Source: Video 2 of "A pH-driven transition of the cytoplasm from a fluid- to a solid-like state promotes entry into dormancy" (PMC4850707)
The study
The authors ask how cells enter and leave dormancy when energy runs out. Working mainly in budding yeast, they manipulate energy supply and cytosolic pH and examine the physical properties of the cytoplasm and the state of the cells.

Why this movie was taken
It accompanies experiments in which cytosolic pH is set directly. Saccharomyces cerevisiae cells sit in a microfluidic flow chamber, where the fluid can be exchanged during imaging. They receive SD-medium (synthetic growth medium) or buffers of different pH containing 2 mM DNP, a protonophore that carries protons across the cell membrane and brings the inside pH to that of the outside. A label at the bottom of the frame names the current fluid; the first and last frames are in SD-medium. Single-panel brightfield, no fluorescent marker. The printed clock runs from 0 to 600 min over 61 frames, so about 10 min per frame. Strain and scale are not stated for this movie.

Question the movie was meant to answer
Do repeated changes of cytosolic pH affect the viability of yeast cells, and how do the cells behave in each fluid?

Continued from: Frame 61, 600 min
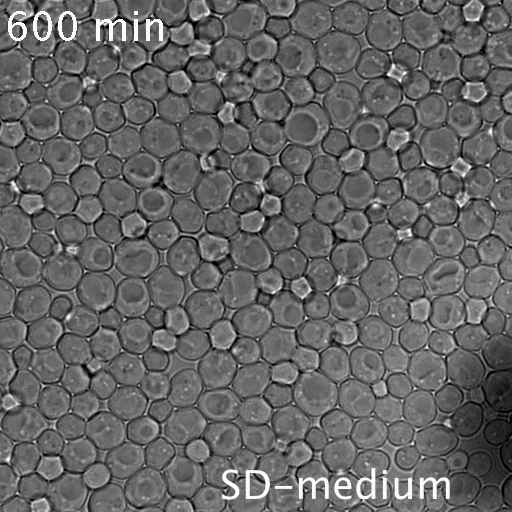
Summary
Budding yeast normally spend ATP on proton pumping to keep the cytosol near neutral; with DNP, buffer pH should set cytosolic pH. In SD-medium (0-50 min), the cells grew asynchronously, enlarging buds and starting new ones. The label switches to pH 5.5 buffer with DNP at 60 min, when cells still look unchanged; by 70 min buds had stalled, and the cytoplasm was refractile and uneven around sharply outlined vacuoles. This probably reflects macromolecular assembly or denser packing with some water loss: outlines were about 6% smaller in area at 120 min than at 60 min.

In pH 7.5 buffer with DNP (120-170 min), the texture largely reversed but growth did not resume, probably because uncoupling, lack of nutrients or both still limited it. After SD-medium returned (by 180 min), stalled buds enlarged from about 210 min, buds that had barely emerged before DNP restarted only at about 260-290 min, and a wave of new buds followed, mostly at 290-330 min. Budding then continued without a clear lull and merged the colonies into a nearly continuous sheet by 530 min, where turgid cells deformed one another yet kept growing to 600 min.

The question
The movie answers this partly. Cells arrested in both DNP buffers, with a visible texture change mainly at pH 5.5, and most visible cells resumed growth in SD-medium. The same stalled buds enlarging at 210-250 min, new buds at 290-330 min and proliferation to 600 min are the strongest evidence, with no evident lysis. One acid-to-neutral sequence therefore leaves viability largely intact. It was not harmless to every cell: one mother, whose vacuole was the most extreme at pH 5.5, and her daughter turned granular during or after the buffers, and no later bud can be assigned to either with confidence.

Only one sequence was seen here. A companion fluorescence movie of the study (Video 3) runs two: GFP particles dimmed and moved about three times less at pH 5.5 and recovered at pH 7.5 both times, and their number rose again in SD-medium after each. That supports tolerance of a second cycle, but it counts particles, not cells. Internal pH was not measured, and DNP, nutrient loss and pH are not separated; buffers in related work contained 2% glucose (PMC7358136), but this movie's are not specified. Cells moved in and out of view, and descendants dilute rare non-growers, so no survival fraction can be given.

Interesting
1. Texture and growth uncoupled at pH 7.5: interiors became more even while buds stayed stalled. Cytoplasmic state may be pH-dependent while growth also needs energy and nutrients. The companion movie's particle mobility agrees, but glucose-starved yeast can lose mobility through volume loss and vacuole swelling rather than pH alone (PMC4811765). I am moderately sure. Test with a pH sensor, cell volume and particle tracking in pH 7.5 buffer with and without glucose and DNP.

2. Buds restarted by size: larger stalled buds grew from about 210 min, three barely emerged ones only at about 260-290 min, near the first wave of new buds. Young buds may have to rebuild polarity, while unbudded cells wait before Start. I am moderately sure of the delay, less of the cause. Test with Cdc42, septin and Whi5 markers in tracked cells, against a medium-exchange control.

3. Large round vacuoles are more conspicuous in the crowded sheet (500-600 min) than at 330 min, while budding continues. Local nutrient depletion, mechanical pressure or cell age could enlarge or fuse vacuoles; I am unsure, because focus also matters. Test with Vph1-GFP z-stacks, varying flow and confinement separately.

